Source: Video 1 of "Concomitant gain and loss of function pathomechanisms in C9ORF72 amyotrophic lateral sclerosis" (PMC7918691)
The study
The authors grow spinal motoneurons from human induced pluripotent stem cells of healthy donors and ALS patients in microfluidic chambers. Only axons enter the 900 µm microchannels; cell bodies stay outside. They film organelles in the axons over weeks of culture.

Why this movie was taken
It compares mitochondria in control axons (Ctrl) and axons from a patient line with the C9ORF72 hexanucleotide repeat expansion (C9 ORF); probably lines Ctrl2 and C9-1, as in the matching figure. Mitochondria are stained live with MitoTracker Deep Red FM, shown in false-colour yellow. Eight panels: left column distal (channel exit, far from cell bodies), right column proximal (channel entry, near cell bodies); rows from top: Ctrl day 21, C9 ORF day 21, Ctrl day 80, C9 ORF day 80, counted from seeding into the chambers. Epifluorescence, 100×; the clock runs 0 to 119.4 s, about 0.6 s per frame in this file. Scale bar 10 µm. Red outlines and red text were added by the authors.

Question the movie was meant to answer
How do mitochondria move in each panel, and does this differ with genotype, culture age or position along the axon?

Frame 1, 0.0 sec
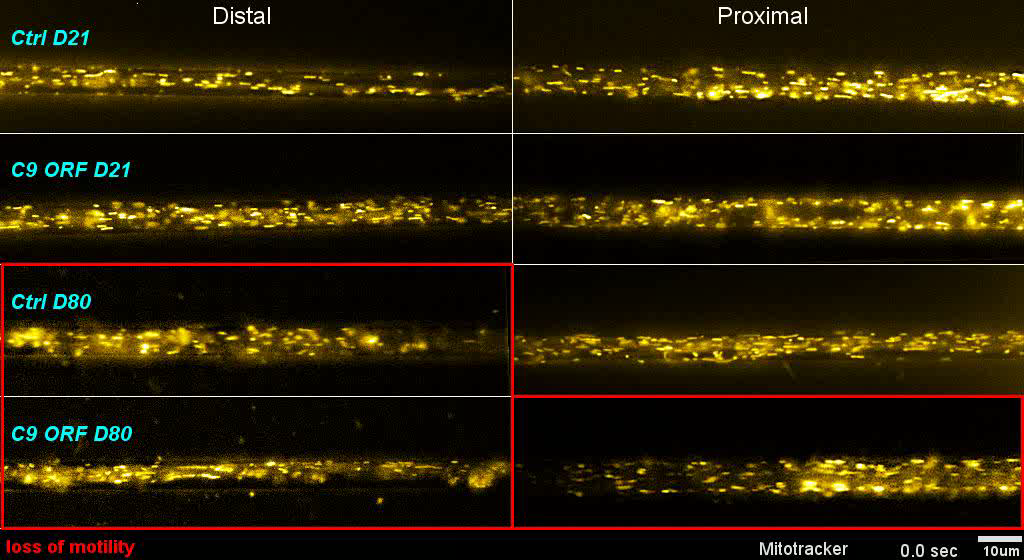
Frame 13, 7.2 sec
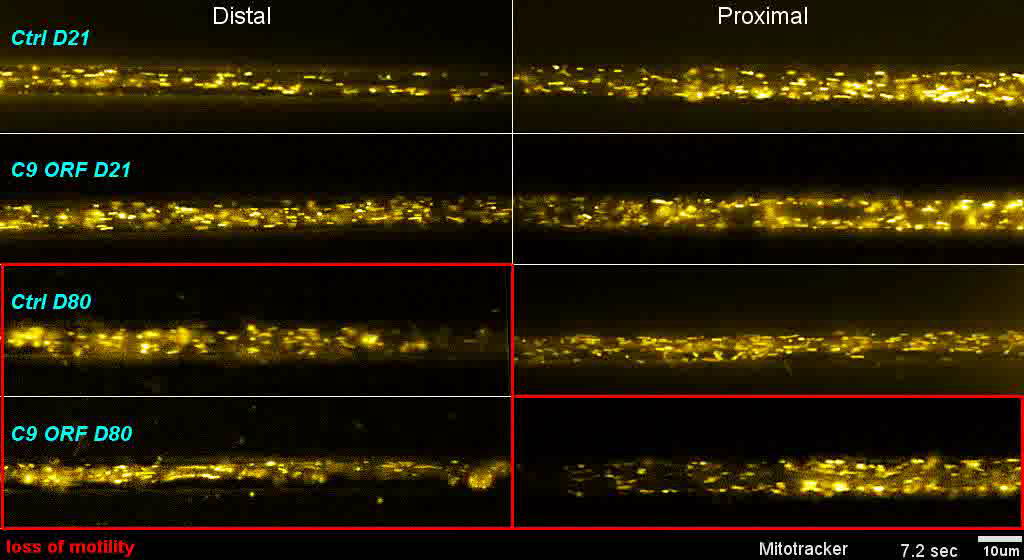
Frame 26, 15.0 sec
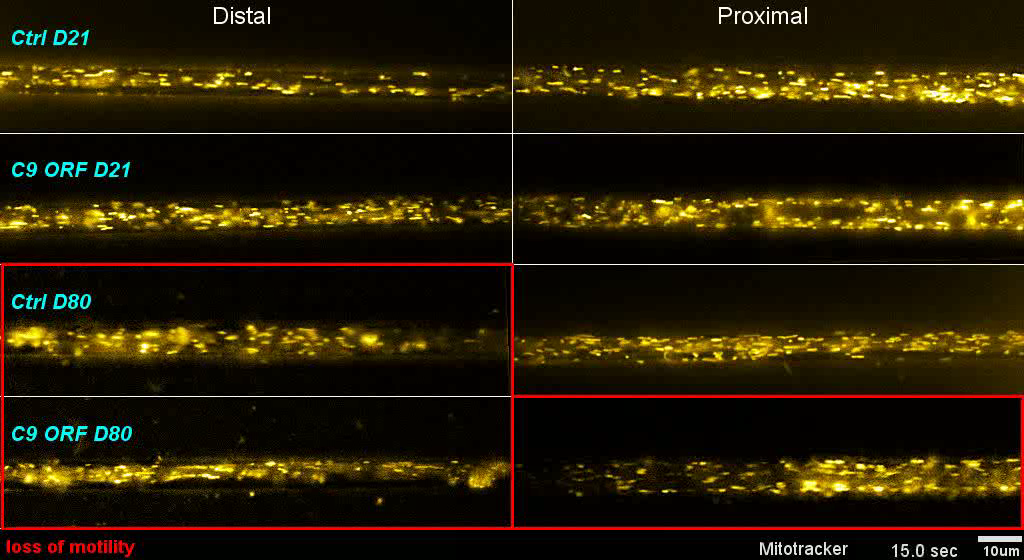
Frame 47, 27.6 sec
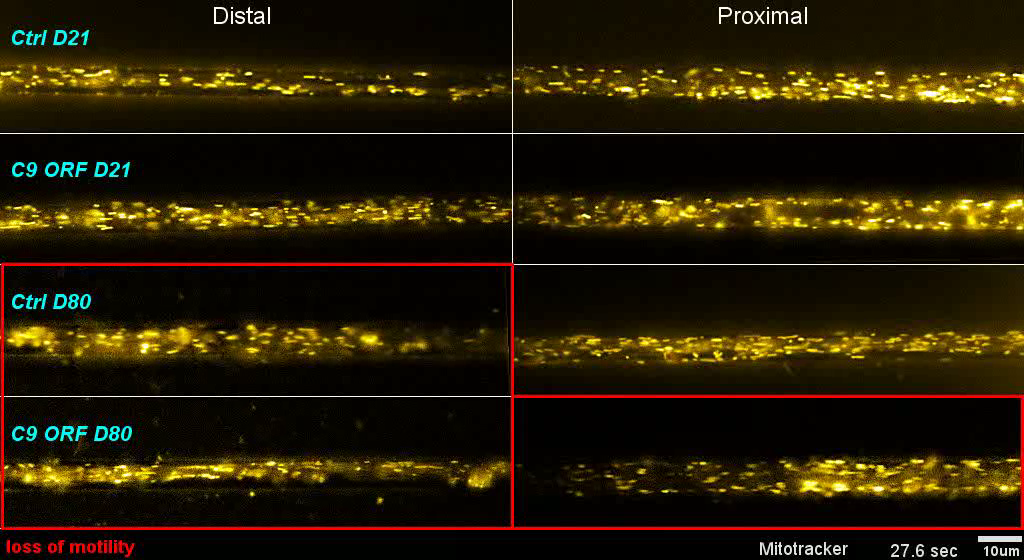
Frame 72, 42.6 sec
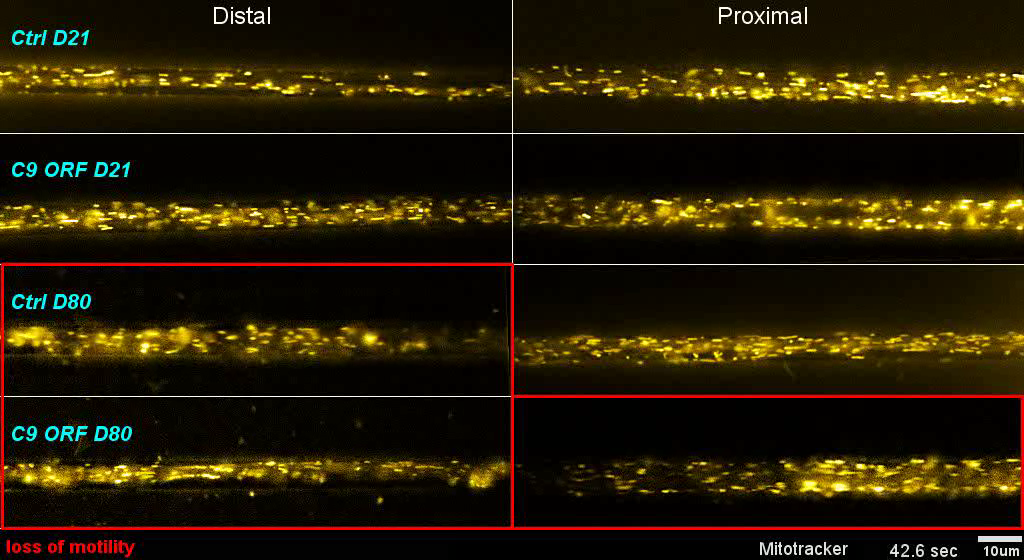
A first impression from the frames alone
Motility loss looks like a switch: runs nearly vanish, with no bundle at an intermediate level. Mobile bundles give 37 to 69 run segments and still ones give 0 to 2. A gradual weakening of motors should give slower or shorter runs first, but I see no bundle in that state. The near-absence from the first seconds could come from a threshold loss of ATP or microtubules, from a global docking signal, or from axons that are dying or cut off from their somas but keep bound dye. The last possibility matters because MitoTracker Deep Red can stay after mitochondria depolarise. The paper's lysosome movie shows the same three conditions nearly still, which would favour a shared cause over mitochondrial anchoring alone.

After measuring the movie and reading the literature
Old axons' transport stops, but not shown abruptly
In 3 of 8 filmed axon bundles, all from old cultures, directed mitochondrial travel is almost gone, but the paper's own measurements at days 40, 50 and 60 lie between normal and stopped, so the proposed all-or-none switch is not supported, although no single axon was followed.

Untested first: nobody here followed one axon from moving to still, so whether a single axon stops abruptly remains open.

What is seen is clear. Of eight mitochondrial bundles, five carry 28-48 runs longer than 5 um and three carry none: control distal, C9 distal and C9 proximal at day 80. Moving time drops from 517-954 s to 15-25 s. The still bundles hold about as many, similarly bright mitochondria, and synthetic movers placed in them are nearly all found at normal speed, though 0.15 um/s movement is partly missed. The lysosome movie gives the same split, 33-49 long runs against 1, 0 and 2, so mitochondrial anchoring alone is unlikely.

Some of my results limit this. Shuffling frames produces many short false runs, in one mobile panel as many as observed, so only long runs are trustworthy. The 2, 2 and 3 short runs in still bundles are at false-positive level as counts. One mitochondrion in the C9 proximal bundle does run, pause and run again, and one lysosome run there covers 22.6 um at 0.31 um/s. Residual speeds are low, but seven mitochondrial runs are too few, and 8-25% of runs in mobile bundles are as slow. I therefore do not claim an intermediate bundle in the movies; the first reader is right that no mitochondrial panel is intermediate.

The reading as a switch fails for another reason. Eight example bundles at one age before onset and one late age cannot separate a switch from a slope, and the paper measured between. Distal phenotype scores are intermediate before day 80 in 3 of 3 control lines and 5 of 5 C9 lines; the probable filmed lines, Ctrl2 and C9-1, rise stepwise distally. Speed parameters fall over these ages. Against a smooth slope, proximal C9-1 and C9-2 scores dip at day 60, and one legend says 'sudden increase'. Population averages could also hide single-axon switching; I give that 8%.

Cause is not tested. Distal microtubule or ATP-synthase drugs reduce both cargoes in this platform; FUS axons in similar chambers lost membrane potential alongside arrest; the authors discuss dying back and a proximal axonopathy. Jitter of docked mitochondria leaned lower in still bundles but overlapped at the noise floor.

Conclusion: the observation is real in 3 of 8 bundles and is the source paper's main result (Figs 2, 3, S1-S4). The nearest paper is the source itself; only the axon-level switch idea is left, without evidence for it here.

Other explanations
1. Each axon stops abruptly at its own time (about 8%). For: 0 of 8 mitochondrial panels intermediate. Against: speed scores fall at intermediate ages. Weak against: a few slow residual runs. Needs single-axon time series, not available.
2. Dying or disconnected axons keeping dye: possible contributor. Authors propose dying back for distal controls, and argue that simple dying back does not fit C9 because both sites decline together. Against complete death in 1 of 3 still conditions only (C9 D80 proximal): one directed mitochondrion, and 2 lysosome runs >5 um, the longest 22.6 um. For the two distal still bundles there is no comparable mitochondrial evidence. Needs viability and membrane-potential dyes.
3. ATP or microtubule loss: either stops both organelles in this platform; authors say these drugs gave different phenotypes from the DNA-damage-linked one. Not separable here; needs ATP sensor and EB3.
4. Mitochondrial docking alone: unlikely, lysosomes also stop in 3 of 3 matching conditions.
5. Stiff or energy-poor axoplasm: jitter test inconclusive. Quiet docked mitochondria, axial rms at 7.2 s 45, 32, 29 nm in still against 56, 36, 55 nm in the 3 measurable mobile panels; intervals overlap; transverse values 25, 19, 17 against 42, 28, 35 nm lean toward less jitter in still panels, but are near compression and localisation noise.
6. Imaging artefact: unlikely, given registration, similar spot contrast and injected movers. Injection was after decoding, so codec loss of faint motion is untested.

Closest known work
PMC7918691 (source; figures and passages opened) is nearest: same axons' conditions, arrest and time course. What is left as new is only the untested axon-level switch idea.
PMC5780468 (passages opened): FUS-ALS in the same kind of chambers, distal arrest of both organelles absent at 9 DIV and present from 21 DIV, with lost JC-1 potential; differs in gene and age.
PMC6233479 (passages opened): residual slower motility in TDP43 against pronounced arrest in FUS; nocodazole and oligomycin reduce both organelles; differs in gene and acute drugs.
PMC7847443 (passages opened): C9orf72 mitochondrial transport deficit rescued by boosting bioenergetics; differs in format.
PMC11252479 (passages opened): partial slowing of transport in C9ORF72 neurons.
PMC11464114 (passages opened): age decline in mouse neurons, largely stable velocity, lower potential.
PMC4732301 (abstract only): progressive loss of motile fraction in adult fly neurons.

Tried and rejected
Whole-panel temporal SD: dominated by drift, intensity change and codec. Threshold 12: noise-linked runs. Frame-shuffle null for all runs: equals or exceeds observed counts in Ctrl D21 distal mitochondria and in lysosomes of Ctrl D80 distal (32-43 against 10) and C9 D80 distal (10-12 against 4); hence I rely on runs >5 um. Pooled speed p values dropped: runs are not independent. First jitter version contaminated by traffic. Claim that lysosomes in still bundles are at an intermediate level dropped: moving time 122-123 s in two panels but 31 s in the third, and short runs there are below shuffled counts. Leftward creep of several lysosomes in Ctrl D80 distal not pursued: could be axon deformation.

